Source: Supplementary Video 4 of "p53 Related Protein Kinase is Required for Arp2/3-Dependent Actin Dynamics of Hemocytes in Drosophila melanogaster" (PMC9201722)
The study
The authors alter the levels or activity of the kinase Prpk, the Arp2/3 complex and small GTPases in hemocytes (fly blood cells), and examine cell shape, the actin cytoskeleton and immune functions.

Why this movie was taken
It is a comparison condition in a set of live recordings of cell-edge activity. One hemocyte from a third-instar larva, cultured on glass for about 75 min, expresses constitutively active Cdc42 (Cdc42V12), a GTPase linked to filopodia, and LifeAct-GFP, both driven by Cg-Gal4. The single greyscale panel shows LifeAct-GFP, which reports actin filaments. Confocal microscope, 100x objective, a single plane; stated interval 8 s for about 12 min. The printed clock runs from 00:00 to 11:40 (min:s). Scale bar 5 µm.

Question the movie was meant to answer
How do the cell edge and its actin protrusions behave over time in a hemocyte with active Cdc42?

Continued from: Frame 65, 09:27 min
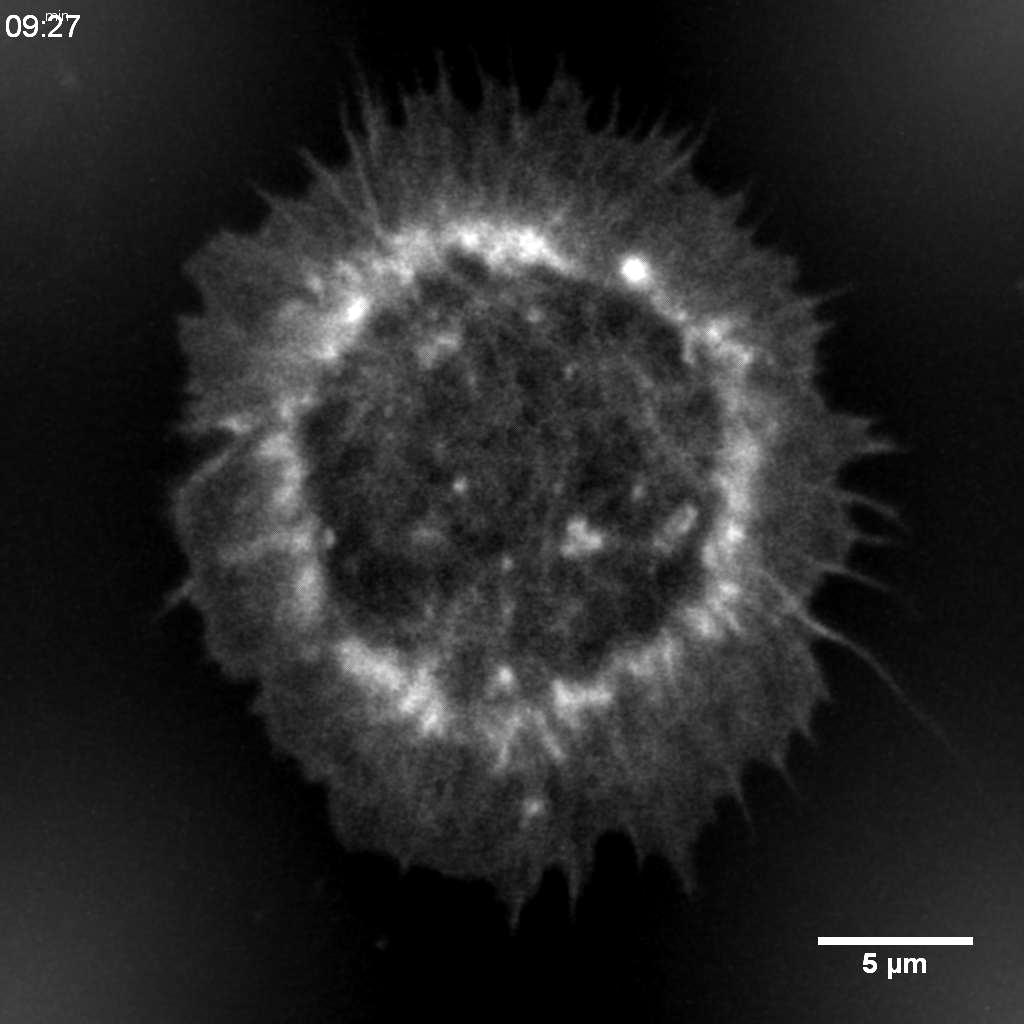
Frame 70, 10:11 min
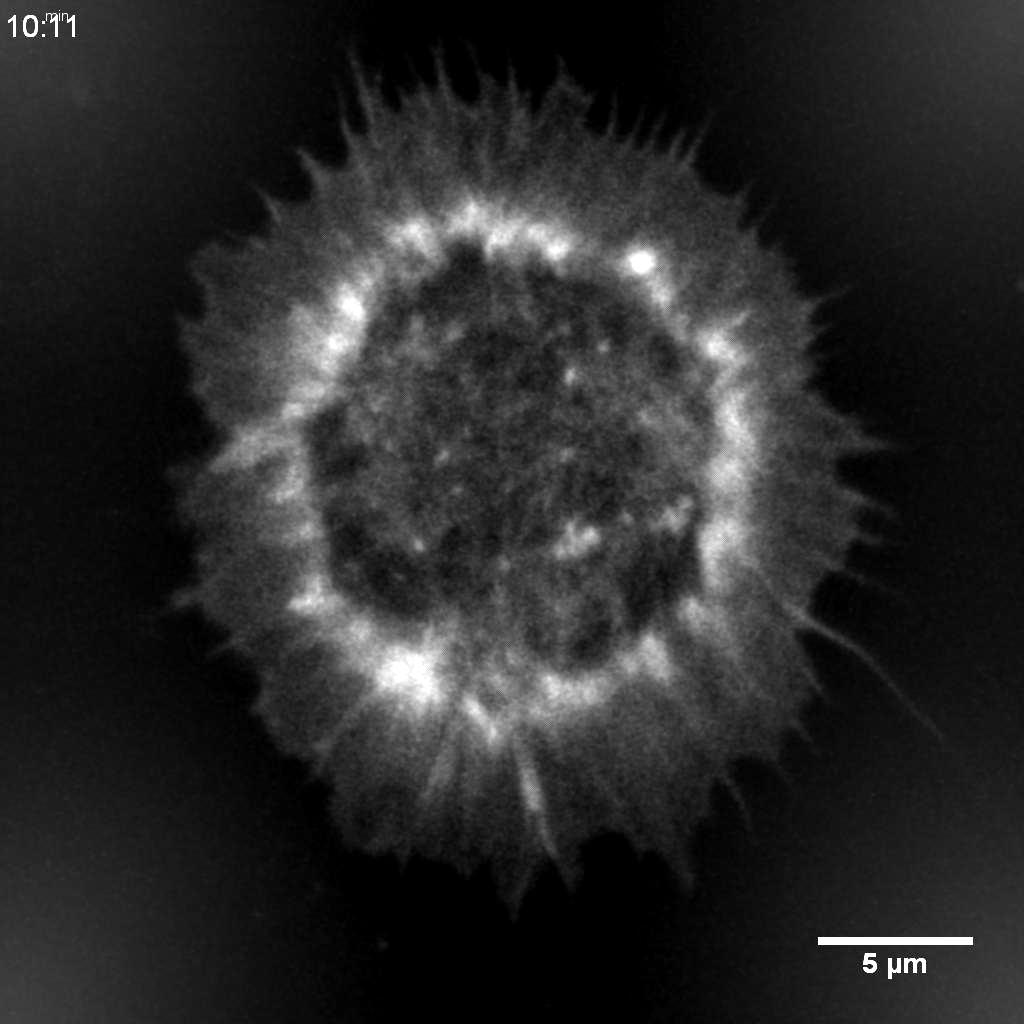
The hemocyte rebuilds a radial bundle through the punctum that had stayed put in its sheet, where an earlier rib had formed and dissolved. A strand first links the punctum to the ring, then strengthens and extends outward, making a nearly straight rib about 3.5 µm long that reaches the base of a marginal spike. The spike does not lengthen and if anything shortens slightly, so filaments are probably being bundled or assembled within the sheet rather than fed in from a growing tip. A second rib at the same spot strengthens the case for an anchored site.

The ring also draws inward there again, by nearly 1 µm, and condenses beside the rib into a bright focus from which fainter ribs fan outward, as it did when the earlier rib formed. Rib assembly may therefore accompany inward compaction of the ring. The ring near the long filopodium's root thins. On the formerly spike-poor flank, the slanting strand broadens and joins the ring as its outer end withdraws; this favours a contracting bundle or fold, though myosin is unlabelled.

In the centre, the bar near the ring breaks into puncta and a diffuse patch condenses into a punctum that later dims, consistent with continued local turnover.

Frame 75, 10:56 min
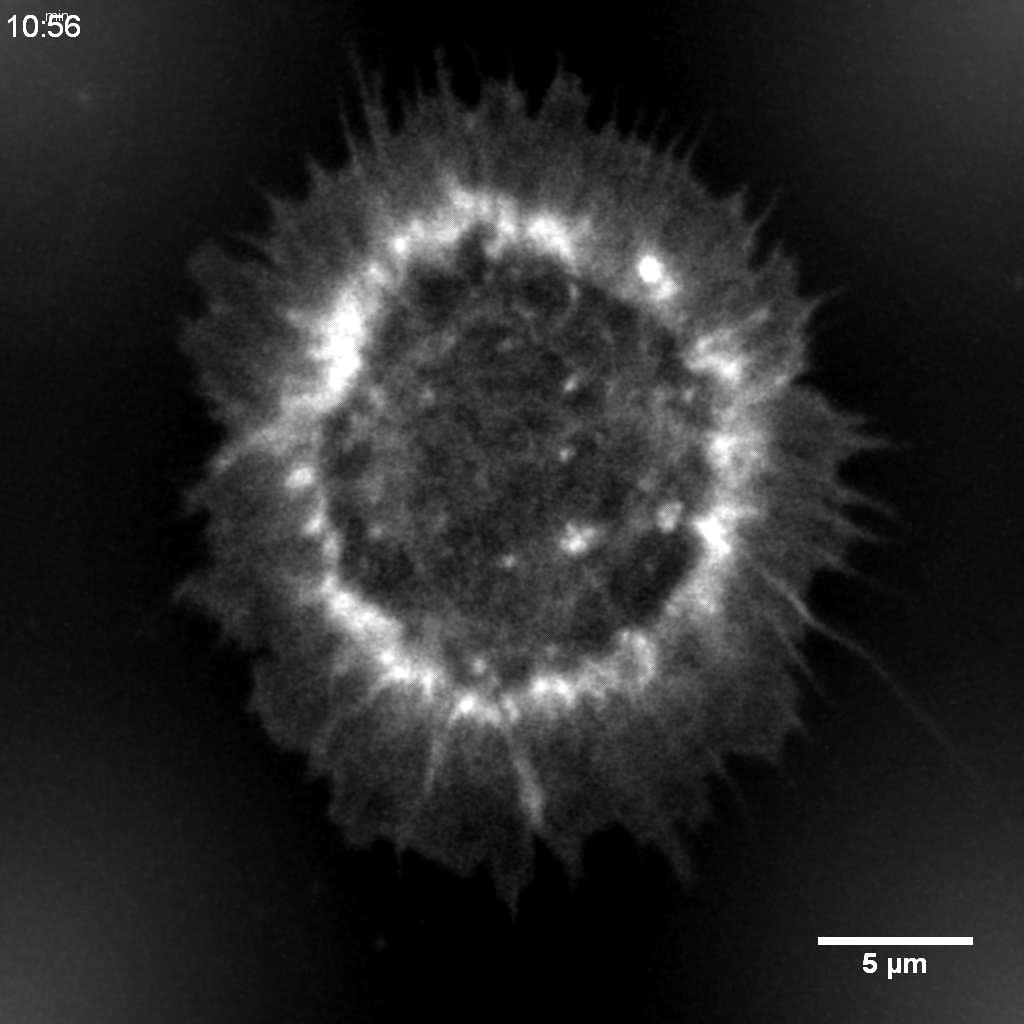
The hemocyte spreads its strongest ring focus into a longer band while concentrating actin elsewhere. Beside the recently built rib, the focus fades gradually as a narrower, nearly continuous arc forms, and a stretch of ring on the formerly spike-poor flank brightens and compacts. Local disassembly with uneven inflow could explain this, although clearing of the nearby central haze suggests that focus contributes.

The new rib keeps its link to the ring but loses about 1 µm of its outer end, so even a bundle reaching a spike's base is short-lived. The long filopodium becomes straighter and its base fainter, while its visible tip changes little, by at most a few tenths of a micrometre, so its length is essentially stable. Between it and the isolated ring focus, the margin folds into a notch, with a strand bordering the adjoining lobe, perhaps a bundle or folded sheet.

In the centre, the puncta near the ring compact and another brightens. An actin loop forms around a dark core at the ring's inner border, possibly coating a vesicle.

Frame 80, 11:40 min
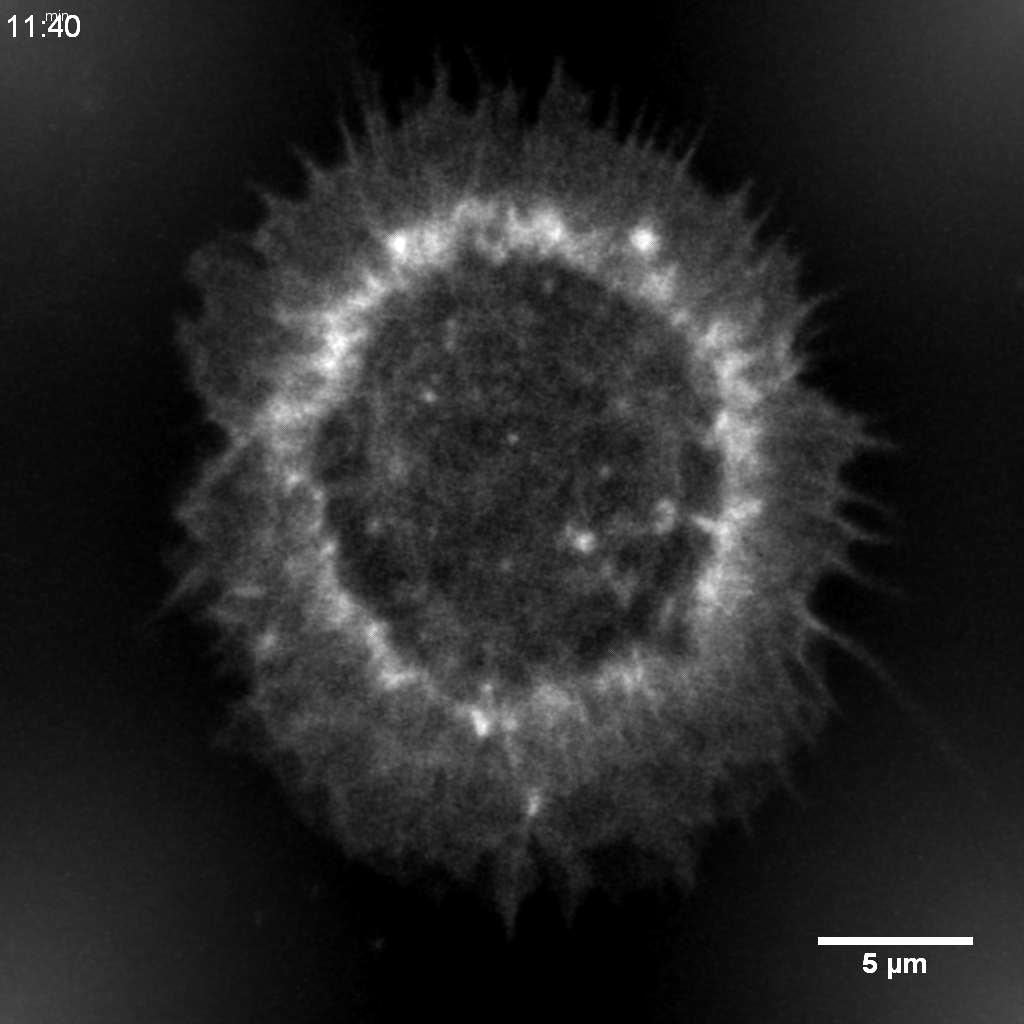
The hemocyte takes apart the radial bundle it had just built, while the punctum in that rib stays in place. The rib fades between the punctum and the ring, and a neighbouring rib weakens. That the punctum both precedes and outlasts the bundle strengthens the case for an anchored site, perhaps an adhesion.

The isolated ring focus stretches outward, and its outer end persists while the inner end fades, so it finishes about 0.8 µm away, farther from the cell centre. Most of this shift is complete before the last frames. Simple retrograde flow cannot explain it; assembly at one end with loss at the other could. The final dimming of the ring, blurring of the sheet and apparent regrowth of a spike are not biological events: the last frame is blended with the opening of the recording.

In the centre, the loop at the ring's border opens, while a smaller one beside the ring persists. Over the whole recording, this cell with active Cdc42 kept its outline, most spikes and its long filopodium, while its sheet, ring and ribs remodelled locally.

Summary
This hemocyte spreads a thin actin sheet around its body, with bundles as spikes and ribs and a dense ring where sheet meets body. With Cdc42 probably locked active, it kept its outline (mean diameter about 23 µm) and long filopodium. Two larger events ran through the local remodelling. First, a smooth, nearly spike-free protrusion travelled sideways along the margin, about 16 µm in 3.5 min (03:23–07:00), advancing in front, withdrawing behind, and collapsing by 08:34. Second, the ring opposite the spiky margin moved inward by 2–2.5 µm (04:08–07:14), brightening as the outer sheet dimmed; it partly relaxed, then moved in again near 10:11. Radial ribs strengthened during both inward phases. Rib strength and spike length often changed independently, and central actin clusters turned over, perhaps on vesicles or adhesions.

Each image averages about 30 s of neighbouring frames, and the averaging loops, so the first and last images are blended together. Changes confined to the first or last step are discounted. The outward shift of the ring focus began earlier and stands.

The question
The edge holds its position and bears many fixed spikes: about half of 44 spike sites were occupied almost throughout, but none of these near-permanent sites lies on the flank swept by the travelling lobe. The study's control hemocyte (Supplementary Video 1) has a smooth, rounded edge without such spikes, so spikes may reflect active Cdc42, though this compares single cells. Sheet growth continues, so active Cdc42 does not replace the lamellipodium with filopodia alone. Whether Arp2/3 builds the sheet is untested; formins can also act downstream of Cdc42 in fly blood cells (PMC13395357). Sheet texture moves inward at up to about 0.8 µm per minute on some flanks, but faster flow, assembly rates and faint tips remain unresolved. A single plane leaves cell height as a partial explanation for ring movement.

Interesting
1. A punctum in the sheet stays within about 0.4 µm of one site for the whole recording, while the ring withdraws from it and ribs form through it and fade twice (06:39–08:34, 10:11–11:40). It may mark an adhesion that organises bundles. The position is clear, but the identity is a guess. Imaging LifeAct with tagged talin or paxillin, or using interference reflection, would test this.

2. The travelling lobe suggests that protrusion spreads to its neighbours and then shuts off. The movement is clear; the mechanism is unknown. Tagged Arp2/3 or WAVE, and Arp2/3 or Frl loss in Cdc42V12 cells, would show what drives it.

3. Spikes keep their places while the sheet between them retreats and refills (02:04, 02:48). They could be adhered, perhaps as retraction fibres, instead of cycling filopodia. Persistence is firm, cause unsure. Tagged Ena or formin at tips and photobleaching of shafts would separate these.

4. Central actin loops closed around dark cores and reopened (02:04–02:48, 10:56–11:40). They may be actin coats on endocytic vesicles; confidence is low to moderate. Fluorescent dextran, a membrane marker and z-stacks could distinguish them from podosome-like adhesions.

